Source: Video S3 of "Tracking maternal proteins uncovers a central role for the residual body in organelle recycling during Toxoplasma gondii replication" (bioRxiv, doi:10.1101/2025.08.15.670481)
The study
Toxoplasma tachyzoites replicate by building two daughter cells inside a mother cell. The authors put HaloTag on proteins of different organelles and use dye pulse-chase labelling to follow protein already present in the mother.

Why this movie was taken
It follows a protein of the micronemes (secretory organelles) live. Parasites expressing MIC2-Halo and IMC1-YFP were labelled with Janelia Fluor 646 for 1 h, washed, and allowed to invade human fibroblasts. No drug treatment is stated. Magenta: MIC2 labelled before invasion ("maternal"). Green: IMC1-YFP, marking the inner membrane complex beneath the parasite surface, in mother and daughters. Widefield, single optical plane, one panel. The printed clock runs 0 to 12 h; 26 frames, so roughly 30 min apart (methods: 15-30 min). Scale bar length is not stated for the video (1 µm in the related figure). Unsure: the video list calls S3 MIC2 and S2 RON2 (a rhoptry protein), but a figure legend cites S2 for MIC2.

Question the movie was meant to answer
Where is the pre-labelled protein over time as the parasite replicates?

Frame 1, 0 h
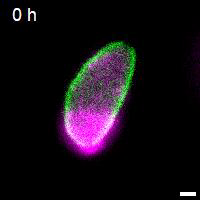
This is a single Toxoplasma tachyzoite that has recently invaded a fibroblast, which itself is not visible. Tachyzoites are polarized: micronemes cluster at the apical end, and they discharge adhesins such as MIC2, a transmembrane protein that links the parasite to host surfaces during gliding and invasion. The inner membrane complex, flattened sacs on an IMC1-containing protein meshwork, supports the cell beneath its plasma membrane. In endodyogeny, two daughters build their own complexes inside the mother and emerge as she is dismantled, often staying joined at a basal residual body. Daughters need micronemes, which they can make anew or, as other work indicates, inherit from the mother [PMC6744512]. Because only MIC2 present before invasion carries dye, the experiment asks whether the old protein reaches daughters, the residual body, or is lost.

For now the parasite looks like an undivided mother: IMC1 forms one continuous outline with no distinct daughter scaffolds inside. Labelled MIC2 fills one end as a dense cap, so that end is probably apical and much of the microneme store has survived invasion. The weak signal through the rest of the cell could be scattered micronemes or out-of-focus light, which also explains the halo beyond the IMC. A broad cap with weak signal behind it fits micronemes better than rhoptries, which RON2 marks as a few compact bodies in the study's companion movie.

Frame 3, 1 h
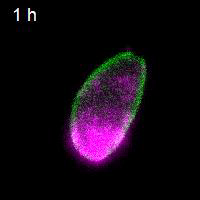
The mother still holds most of her old MIC2 at the apical end and has not visibly begun building daughters, as no IMC1 scaffolds appear inside her outline. She could be in G1 or already replicating her DNA, since IMC1 only reports a bud once its scaffold is assembling; tachyzoites typically take about 7 h per cycle [PMC4134349]. After invasion there is little need to secrete adhesins, so a persisting microneme store is expected.

Outside the cap, weaker MIC2 patches now stand out along the sides and toward the basal end, around a darker middle that is probably the nucleus excluding vesicles. These patches differ from frame to frame, so they could be mobile micronemes or material passing through the single focal plane; they do not show net movement out of the cap. The cap's softer inner border is equally ambiguous.

One refinement to the earlier "continuous outline": IMC1 dips and thins at the end opposite the cap throughout, perhaps the basal opening of the IMC, which would support the apical assignment.

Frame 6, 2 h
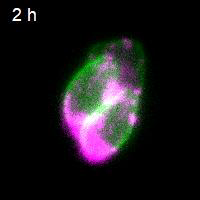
The parasite has now gone into endodyogeny. A diffuse IMC1 haze first appears in mid-cell while the clock still reads 1 h; half an hour later two short scaffolds lie side by side there, and by 2 h two daughters fill most of the mother, their inner membrane complexes meeting at a bright seam. The mother's own IMC1 dims beside them and is clearest around her basal end, though the dimming may partly reflect display scaling.

While the scaffolds were short, the dense MIC2 cap lay mainly ahead of them, at the mother's apex. Once the daughters reach that apex, the cap has two lobes with a shallow notch at the seam, so each daughter is probably gaining a share as it begins to emerge.

A second MIC2 mass now sits at the seam's inner end, near the daughters' bases, with smaller clusters along one side and toward the mother's base. The basal half holds about a third of the visible MIC2, up from about a quarter, although the cap is too bright for an exact share. In other work, maternal MIC2 gathers at the residual body before being sent to daughters [PMC6744512], and this may be such a posterior store; one focal plane cannot show whether it lies inside a daughter.

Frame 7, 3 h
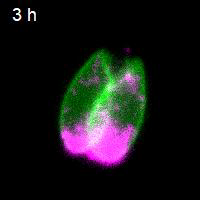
The two daughters have largely replaced their mother. Each is now enclosed by its own IMC1 outline, and a cleft separates their basal ends where the mother's faint outline closed at 2 h. As budding finishes, the mother's inner membrane complex is normally dismantled and partly recycled, while daughters take over her plasma membrane; her loss of outline here fits that.

Old MIC2 now caps both daughters' apical ends, strengthening the case that maternal micronemes are inherited rather than discarded. The caps still touch, and one looks larger, but a single plane cannot measure the shares. The mass at the seam's inner end has gone from that position. Its contents may have joined the apical stores, with some perhaps in the patch near one daughter's base, though loss from focus is possible.

A faint MIC2 spot lies just beyond the basal ends, close to where one sat inside the mother's base at 2 h. It may be material left for a residual body.

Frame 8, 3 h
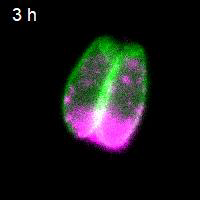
The two daughters now look like complete, paired cells that stay pressed together, and they have kept their inherited MIC2 through the end of division. About half an hour on, although the clock still reads 3 h, the IMC1 seam is straighter and reaches between the two MIC2 caps, so the stores look more clearly assigned to separate cells. One cap still looks larger, which could mean unequal inheritance or simply a different tilt through the focal plane.

The daughters' basal ends have drawn closer, leaving a shallower cleft bordered by strong IMC1. Sister tachyzoites usually stay connected there through the residual body, which could hold the ends together, though the connection itself is not visible.

The MIC2 spot beyond the bases has almost vanished, weakening my residual-body suggestion. Small MIC2 patches remain within both daughters' outlines, including two near one base where a larger patch sat before. They are probably scattered micronemes outside the apical store, but I cannot follow individual ones or tell which way they move.

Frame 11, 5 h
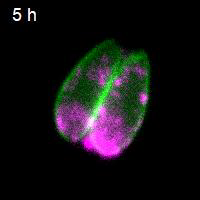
The daughters appear to be between divisions: neither shows a new IMC1 scaffold inside over this interval, and the pair has widened slightly, as expected if they are growing in G1. Their shared seam stays straight, so they remain closely paired.

The old MIC2 is less tightly packed at both apices. One daughter's cap has faded progressively into a diffuse zone with a brighter edge, while her sister's stays dense longer, then is brightest only at the tip. Micronemes may be dispersing, but tilting of the cells through the focal plane could do the same, so this does not establish loss or secretion.

A compact MIC2 knob has become distinct between the two apices, beyond the clear IMC1 outline. It may be the fading daughter's tip, tilted toward her sister, or MIC2 released into the vacuole.

Patches farther back keep changing position in both cells, consistent with mobile micronemes. No strong MIC2 deposit builds up in the basal cleft, so residual-body recycling is still not evident.

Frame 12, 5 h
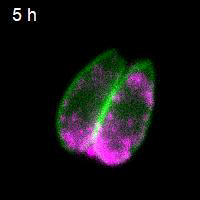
The sisters still appear to be between divisions, with no daughter scaffolds inside either IMC1 outline, but the old MIC2 is redistributing within them. In the daughter whose cap had faded, the diffuse zone has shrunk and MIC2 is gathered in spots nearer the apex. The cap as a whole has barely brightened and remains well below its level at 3 h, so this is a change of arrangement rather than a recovery. It could reflect shifting micronemes or a changing tilt, and it does not yet show whether any MIC2 was lost.

Her sister keeps a bright apical rim around a dimmer centre, while a broad MIC2 patch now arcs along the side near her base, where only separate spots were seen before. Micronemes may have moved rearward or gathered there, or may simply have come into focus. The patch lies inside her IMC1 outline, so it is not evidence of residual-body delivery.

The knob between the apices persists, smaller but still outside the clear IMC1 of both cells. It could be an apical tip out of the focal plane or MIC2 released into the vacuole.

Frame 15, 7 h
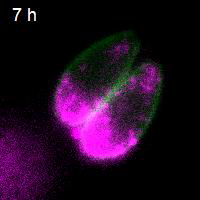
The sisters remain between divisions, with no new IMC1 scaffold visible inside either, and most of their old MIC2 still sits apically about four hours after they formed. Both caps, including the one that had faded, are again dense and reach farther back beside the seam. Within one interval, between 5 and 6 h, the pair's MIC2 brightened about 1.5-fold while its IMC1 dimmed by about 40%. Because washed-out dye should not mark newly made MIC2, this more likely reflects focus or display scaling than added protein, and the IMC1 dimming need not mean loss. The share of MIC2 toward the apex hardly changed. The knob between the apices now runs into the overexposed caps, so its nature stays open.

Behind the caps, MIC2 first appears as many scattered spots in both cells, then mainly as a cluster near each base, leaving the probable nuclear region dark. Micronemes may be gathering there, but a changing tilt could also contribute, as the pair has rotated. Each cluster lies within its own cell and the cleft between them stays clear, so the residual body still shows no MIC2 build-up.

The diffuse signal arriving nearby lacks an IMC1 outline and is probably another labelled parasite out of focus.

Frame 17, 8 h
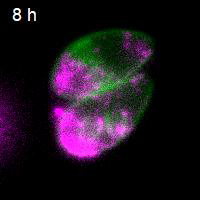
Both sisters have begun a second round of endodyogeny, nearly in step, as expected for parasites sharing a vacuole. IMC1 appears inside their outlines for the first time since they formed, about six hours after the first scaffolds, which fits a tachyzoite cycle. In one sister, it forms a band behind the cap, strongest on the outer side and beside the shared seam, leaving the apex in front of it dim. In the other, fainter scaffolds resolve into two short daughter buds side by side. These two are spaced along the mother's long axis rather than across it, so they may be growing at an angle to that axis, or the cell may be tilted.

Old MIC2 is also spreading behind the apices. The first sister's cap has become a small bright focus with a hazy zone reaching the new IMC1, while her sister keeps a dense cap with clusters among the buds. Most of it still lies ahead of the scaffolds, as when the first mother began to bud. Some micronemes may be moving toward the growing daughters, although overlap in widefield does not show that they are inside.

A gap now separates the caps. MIC2 patches remain near both bases, with no clear deposit in the cleft.

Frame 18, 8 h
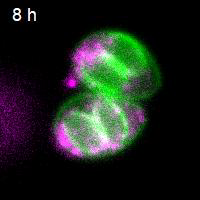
Both sisters are now well into their second, nearly synchronous endodyogeny. In one, two IMC1-bounded daughters lie side by side with a bright shared seam, inside the mother's fainter outline. Their seam runs steeply across her long axis, at roughly 70°, so this pair is growing across its mother rather than toward her old apex. Her sister has strong IMC1 bands enclosing one daughter and probably a second on the outer side, with their seam closer to their mother's axis. The short buds became scaffolds this extended within about half an hour, so elongation is rapid, as in the first round.

Old MIC2 is being redistributed as the daughters grow. One dense cap is reduced to a thin crescent between a daughter scaffold and the mother's surface, with more MIC2 at the seam's end; the other now lies over the ends of the new scaffolds. This fits micronemes moving to daughter apices, but not all are inside. Weaker MIC2 also lies behind the scaffolds, within both mothers' basal outlines, and could later enter residual bodies.

A compact MIC2 spot beside one apex, outside clear IMC1, may be the mother's old tip or released material, perhaps the knob seen between the apices since 4–5 h.

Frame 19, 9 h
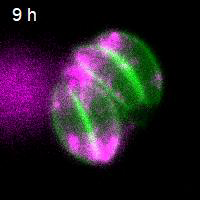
The second division is nearly finished: two pairs of daughters now largely fill the space their mothers occupied, each pair sharing one straight IMC1 seam. Most of the maternal outline has gone, but each pair still has a small compartment with dim IMC1 at one end, probably the last of its mother. In the first division, such a remnant marked the daughters' basal side. Here the two lie at opposite ends of the group, so the pairs are probably arranged head to tail. The pair that grew across its mother keeps nearly the seam direction it had half an hour earlier, so its orientation was largely set during budding. This is unusual: in other work about 95% of normal daughters grew in the same direction [PMC6785269].

In one pair, old MIC2 is concentrated on both sides of the seam's apical end, and its remnant holds little, so both daughters have probably inherited micronemes from their grandmother's pre-invasion store. In the other, dense MIC2 lies at both ends. The end away from the remnant is probably apical. The other mass overlaps the remnant and could be MIC2 held in a forming residual body, but it also merges with the neighbouring pair's apical MIC2.

The isolated spot is no longer distinct; it may have joined that mass or left focus.

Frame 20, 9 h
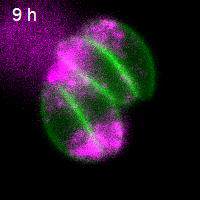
The second division now looks essentially complete, giving four closely packed parasites. Both dim maternal remnants have disappeared as distinct compartments within about half an hour, consistent with the last of the mothers' inner membrane complexes being dismantled or recycled. The boundary between the two pairs has sharpened into a straight IMC1 seam nearly parallel to the two sister seams, so neighbouring cells are pressed together.

In the pair that had MIC2 at both ends, the clusters at the end away from the old remnant have become two broad lobes flanking the sister seam, much like the paired caps after the first division. That strengthens the view that this end is apical in both daughters.

The mass at the opposite end remains where this pair's remnant was. Its brightest part lies outside clear IMC1, in the notch between the pairs, and the rest overlaps the neighbouring daughter's cap. It could therefore combine her apical store with MIC2 held in a residual body, or be MIC2 released into the vacuole. The other pair's outer daughter now shows several apical MIC2 clusters instead of one dense focus, through dispersal or tilt. The cleft beside that pair's bases holds little MIC2.

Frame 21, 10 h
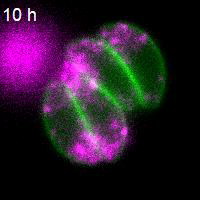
The four parasites appear to have entered the gap between divisions: no new IMC1 scaffold lies inside any outline, and all three seams persist, so the group stays closely packed. Their old MIC2 is loosening much as it did after the first division. In the pair with two MIC2-rich ends, the broad lobes have broken into an arc of clusters along the rounded end, plus a compact spot on one side. Micronemes are probably spreading out beneath the surface, though slight rotation or rescaling against the brighter out-of-focus neighbour could contribute, so I would not call this loss.

The mass between the pairs persists but is less compact, and now reaches that pair's sister seam, with a small focus on the boundary between pairs. If their rounded end is apical, a residual body could lie there, but it still overlaps the neighbouring daughter's apex. Faint MIC2 spots near the other pair's bases show no build-up in the cleft.

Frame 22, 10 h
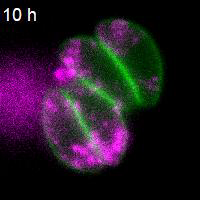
The four parasites remain between divisions, with no new IMC1 scaffold inside any outline, while their old MIC2 sorts into more separate clusters. The mass between the pairs has resolved into a few compact foci below a weaker column at the neighbouring daughter's apical end, and it no longer covers the other pair's sister seam. Most of it therefore probably belongs to that daughter's microneme store. One bright focus, however, sits in the notch between pairs, beyond her IMC1 edge. It could be her apical tip, released MIC2 or residual-body material, since the other pair's bases probably meet there.

At the other pair's rounded end, the MIC2 arc persists, and the former side spot has become part of a broad band along one daughter's flank, consistent with micronemes spreading beneath the surface. The outermost parasite's apical MIC2 is dimmer and more diffuse, while a faint patch has become clearer near her base. Movement or a focus change could explain both, and the cleft beside her pair's bases still shows no deposit.

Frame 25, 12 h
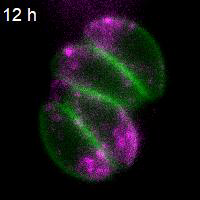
The four parasites are still between divisions, with no new IMC1 scaffold inside any outline, and old MIC2 remains in all of them about 12 h after imaging began. At the rounded end of one pair, the MIC2 arc has resolved into two masses on either side of the sister seam, supporting the view that this end is apical and each sister holds her own store. In the other pair, the outermost parasite's apical MIC2 brightened at 11 h and then partly dimmed again, so its earlier fading was probably a focus change. Her sister now shows a compact apical focus with weaker MIC2 behind it; dispersal or a changed focus could explain this.

The focus in the notch separated from that sister's cap and lay outside clear IMC1, which weakens my apical-tip reading, then faded to a faint haze. Because the notch adjoins the first pair's probable bases, it could be residual-body material, though released MIC2 remains possible.

MIC2 at the first pair's apical end is now only about half as bright as at 10 h, while IMC1 there fell by about a fifth. Bleaching, focus, dilution in growing cells or loss could contribute, so the movie cannot say how much of the original store survives.

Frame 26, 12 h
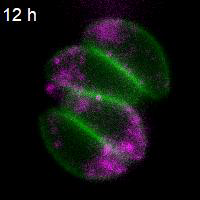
The four parasites still show no new IMC1 scaffold, so they remain between divisions while their inherited MIC2 becomes more broken up. At the first pair's rounded end, one sister's dense mass has broken into clusters along her surface, with a brighter focus near the sister seam. Her sibling's store stays broad. This fits micronemes loosening beneath the apical surface, though tilt could contribute. A MIC2 patch is now clearer near the probable base of the clustered cell, perhaps micronemes farther back or material newly in focus.

In the other pair, both bright apical foci have given way to broader patches, so each cell still holds a visible store.

A compact MIC2 spot is again visible at the notch, outside clear IMC1, so its earlier fading was probably a focus change. A residual body is possible, but the neighbouring cell's MIC2 now reaches close to it, so her tip or released material remains plausible. The MIC2 is dimmer again in both pairs, so amounts cannot be judged, but most of what is visible lies inside the four granddaughters.

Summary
Toxoplasma tachyzoites divide by building two daughters inside a mother, each on a new inner membrane complex. The dyed MIC2 was made before invasion, so it reports how the mother's micronemes are passed on. At 0–1 h, one parasite held most of it in an apical cap. Between 1 and 2 h, two IMC1 scaffolds appeared in mid-cell, behind that cap; as they grew, the cap became two lobes and a second MIC2 mass appeared near the daughters' bases. By 3 h that mass had gone and two daughters had replaced the mother, each with an old-MIC2 cap. Over the next four to five hours no new scaffolds appeared and the pair grew, while the caps changed texture but kept a similar apical share. At about 8 h, both sisters started a second, nearly synchronous endodyogeny, roughly six hours after the first. Its short buds became long scaffolds within about half an hour, and one pair grew across its mother's long axis. Four parasites were formed by 9 h, first with two dim maternal remnants, which then vanished. Through 12 h, all four stayed undivided. Old MIC2 remained in them, mostly toward their probable apices, in increasingly scattered and dimmer clusters.

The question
Most visible pre-labelled MIC2 starts at the mother's apex (0 h), is found at both daughters' apices (3 h), and reaches the four granddaughters (9–12 h). Part of it may pass through a posterior store: the basal half held about a third of the visible MIC2 at 2 h, against about a quarter before and after. This fits other work in which the residual body stores and sorts maternal micronemes [PMC6744512], but the frames cannot follow that mass into the caps. Inheritance through the first division is clear. The second is less certain because the cells rotated, although the remnants at 9 h identify the pairs' basal ends independently of MIC2. No lasting deposit formed in the basal cleft after the first division. After the second, MIC2 overlapped one pair's remnant, and a compact spot stayed near its bases to 12 h; this could be residual-body material, released MIC2 or a neighbour's tip. MIC2 brightness fell by more than half at one pair's apical end between 10 and 12 h, more than IMC1 did. One plane, saturated caps, changing display scaling and possible bleaching prevent measuring shares or loss, and newly made MIC2 is not shown.

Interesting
1. The posterior MIC2 mass at 2 h disappears within about half an hour as the daughters finish. Micronemes may be collected behind the daughters and then sent forward along F-actin, which is known to move them [PMC6744512]. Confidence is low to moderate, because the mass could have left focus. Fast three-dimensional imaging with an actin marker, then disruption of actin or its motors, would test it.

2. The two pairs lie head to tail from 9 h, although both mothers' caps faced the same side at 8 h. One pair's seam already ran at roughly 70° to its mother's axis during budding and turned only about 10° by the next frame, so the arrangement was probably largely set by how the buds grew rather than by a finished pair swinging round. Confidence is moderate; tilt could exaggerate the angle. About 95% of normal daughters grow in the same direction [PMC6785269], so this may be a rare case. Independent apical and basal markers in three dimensions would test it.

3. Sisters may inherit unequal amounts of old MIC2: one was brighter in every frame from 3 to 7 h, by roughly 1.1 to 1.9 times. This could reflect uneven capture, or simply depth and tilt, and other work found an even distribution [PMC6744512]. Confidence is low from one saturated plane. Volume measurements across many sister pairs, then tests of egress and invasion, would show whether it is real and matters.

